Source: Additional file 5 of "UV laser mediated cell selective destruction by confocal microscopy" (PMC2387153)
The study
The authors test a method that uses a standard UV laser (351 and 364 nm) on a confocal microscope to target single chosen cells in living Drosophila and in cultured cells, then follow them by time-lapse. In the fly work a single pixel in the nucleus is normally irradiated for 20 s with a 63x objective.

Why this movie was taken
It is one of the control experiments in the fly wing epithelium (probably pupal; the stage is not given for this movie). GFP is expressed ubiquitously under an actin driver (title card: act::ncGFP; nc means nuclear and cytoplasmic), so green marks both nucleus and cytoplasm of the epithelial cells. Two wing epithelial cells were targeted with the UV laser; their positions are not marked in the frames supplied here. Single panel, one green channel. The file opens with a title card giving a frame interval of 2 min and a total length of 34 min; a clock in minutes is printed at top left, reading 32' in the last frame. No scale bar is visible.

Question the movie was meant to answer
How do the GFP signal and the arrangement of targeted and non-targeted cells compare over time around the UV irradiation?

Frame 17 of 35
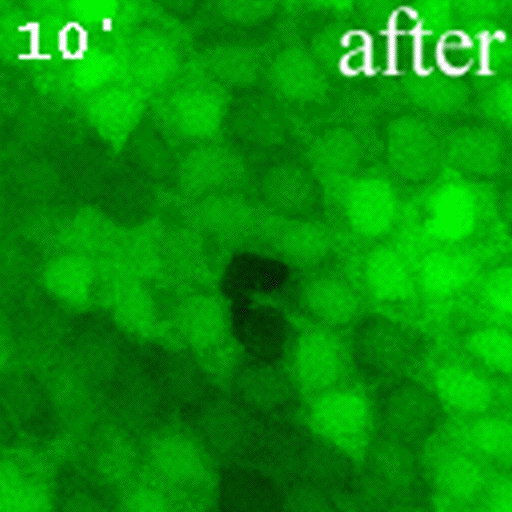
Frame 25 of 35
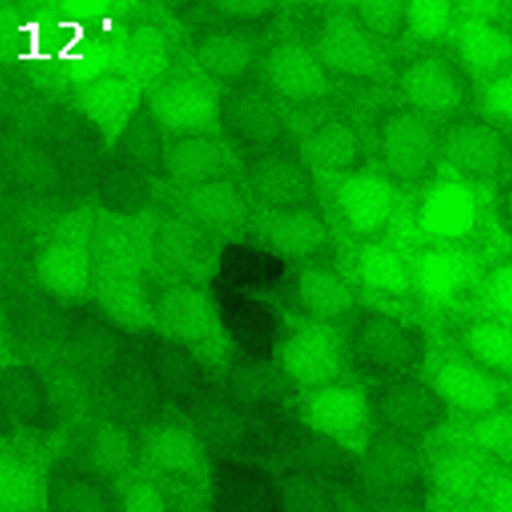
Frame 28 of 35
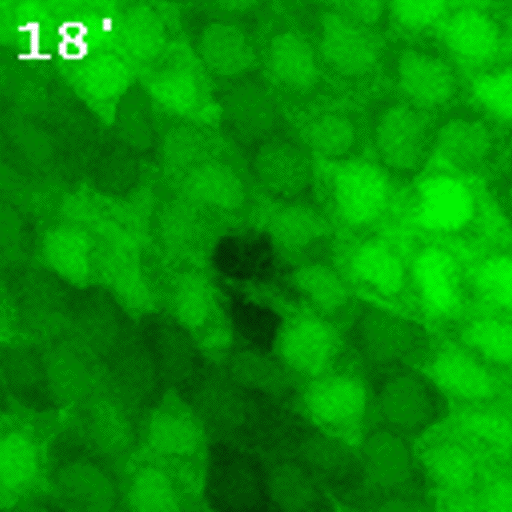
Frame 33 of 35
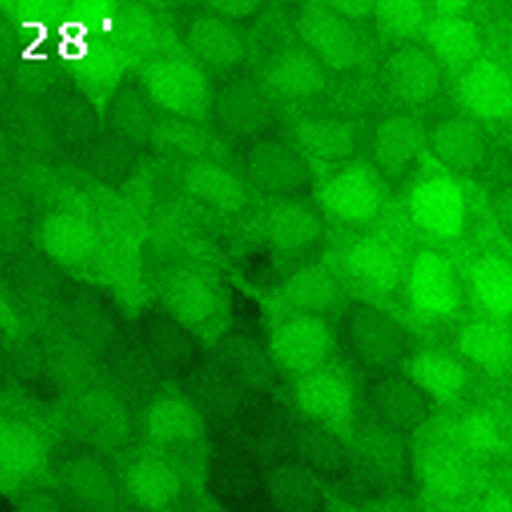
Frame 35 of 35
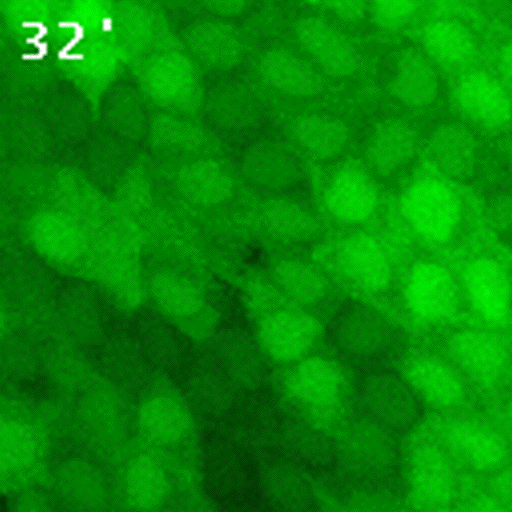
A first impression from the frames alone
One neighbour appears to insert a thin process between the two dead cells, splitting the wound before either half closes. Frames show a thin labelled strip between the dark cells at 10-12 min that fades by 14 min, returns ragged and broader at 16-18 min, then becomes a narrow, taut process by 20-22 min. It looks continuous with the cytoplasm of one bright neighbour and its tip passes beyond the dark sites, where it looks frayed. Closure therefore begins along the former shared border of the two dead cells rather than only at the outer rim. Inference: a single neighbour invades the weakened dead-dead interface, making two small wounds out of one. The main alternatives are a lateral or basal protrusion that existed before and is revealed by loss of GFP around it, or cytoplasm squeezed between the remains.

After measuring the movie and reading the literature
Living cytoplasm bridges gap between two killed cells
In the one case filmed, after two touching fly wing cells were killed by laser, a thin tongue of living cytoplasm that already lay partly between them at 10 minutes extended along their shared border until it joined the other side by about 20-22 minutes, leaving two dark gaps that then shrank.

The tests that would settle this reading cannot be run here: the movie has no depth, membrane or actin information, and there is one two-cell ablation (n = 1) with no one-cell time course. What follows describes that single event.

Two adjacent wing epithelial cells were killed. The movie holds one view before UV and then one every 2 min from 10 to 32 min; other frames are held copies.

After drift correction, a bright strip runs along the border of the two dark cells. It exceeds the 99th percentile of random lines in the tissue at 10 of 12 time points; at 14 and 16 min it does not. The first reader's sequence therefore holds: present at 10-12 min, faint at 14 min, ragged at 16 min, narrow and distinct by 20 min. Meanwhile the hole widened until 14 min, as a recoiling wound would; that link is inference.

From 14 to 20 min the low-signal part of the border shrank from about 43 to 5 pixels and was gone at 22 min. The right end moved 28 pixels and the left 10, while right-hand nuclei moved 1-2 pixels. The dark patch became two at 16-22 min, depending on threshold, and both shrank. Some numbers weaken this. Measured from 10 min, the right end gained only 13 pixels. At the lowest cut-off both ends moved about equally, and from 18 to 20 min the left end moved more.

So parts of the interpretation go too far. The strip was already there at the first image after UV and may predate it; the before image, with all cells bright, cannot tell. What is new later is its extension across the rest of the border. It cannot be assigned to one neighbour, since paths to three right-hand nuclei are equally bright. Nor is it shown that closure starts there rather than at the rim, which also advances.

Depth is the main unknown. Methods mention Z projections, and pupal wing cells own lateral and basal processes. Steady texture excludes only gross defocus.

The paper says only that neighbours occupy the space; its 22 min panel shows the strip, unmarked. Rapid protrusion of neighbours into killed-cell space is known in fly pupal epidermis and MDCK layers. What remains as new is one instance of a two-cell gap being divided along the dead-dead border. Cause and mechanism are untested. It is a new case of a known kind, worth a membrane-labelled z-stack.

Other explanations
1. Pre-existing lateral sliver unmasked by loss of GFP, its later changes being only relaxation of the stretched hole (about 20%). For: strong at 10'; net right-end gain from 10' is only 13 px; the before frame cannot resolve it. Against: the low-signal stretch at 10' (about 20 px) is gone by 22' and the border's left part rises from about 0.4 to 0.9 of median. A pre-existing root plus later extension is compatible with the best explanation.
2. Process at another depth, such as the basal or lateral network of pupal wing cells (about 15%). For: Methods mention Z-stack projections; such links exist in pupal wings (PMC10897427). Against, weakly: the two holes shrink around it; focus-sensitive texture away from the wound is steady at 0.033-0.037, which excludes only gross defocus.
3. Dead-cell remains squeezed into a line (about 4%). Against: strip reaches 0.9-1.1 of median, dead cells about 0.4.
4. Haemocyte (about 1%). No separate cell body seen; haemocytes can reach pupal wing wounds from veins (PMC6122984); stage unknown.
5. Drift, bleaching, noise: rejected as sole cause by registration, median normalisation and control lines.

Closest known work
Nearest: PMC11519390 (opened). Pupal Drosophila abdominal epidermis, UV ablation of one or 4-6 cells; edge neighbours form broad Rac-WAVE-Arp2/3 lamellipodia within 3 min. Same: fast neighbour protrusion into killed-cell space in pupal epithelium. Differs: tissue; the passages read do not mention a process along the border between two dead cells. Left as new: only that, in one two-cell event, the dark area was divided in two along that border.
PMC7810754 (opened): MDCK neighbours extend basal lamellipodia under laser-killed cells, sealing in about 30 min; passages read concern single dying cells.
PMC5520696 (opened): fly polar cells are laterally enveloped and isolated by neighbours over hours, before apoptosis.
PMC11472926 (opened): clustered apoptosis in fly larval epidermis, ERK and timing; no splitting in passages read.
PMC10514509 (opened): one- to ten-cell ablation in airway organoids; no splitting in passages read.
PMC10897427 (opened): protrusion network of pupal wing cells, a source for rival 2.
PMC6122984 (opened): haemocytes leaving pupal wing veins to wounds, rival 4.

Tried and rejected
Drift, held frames, bleaching and noise do not by themselves explain the strip. A spike at a bright-cell corner far from the wound, at top left, also narrows over time, so thin tips form at bright/dim borders without nearby injury; it does not cross a dark gap. Assigning the strip to one neighbour by brightest path failed: three right-hand nuclei are equal at 18' and 20'. Radial rim measurement was too irregular to rank the strip's advance against the outer rim; from 20' to 22' the upper hole's N rim distance fell from 18 to 6 px and NW from 26 to 5, so 'closure begins along the shared border rather than at the rim' is not established. Right-led advance was not robust at the lowest cut-off. Searches on hair cells, cell competition, cytokinesis and two-cell ablation returned nothing closer.

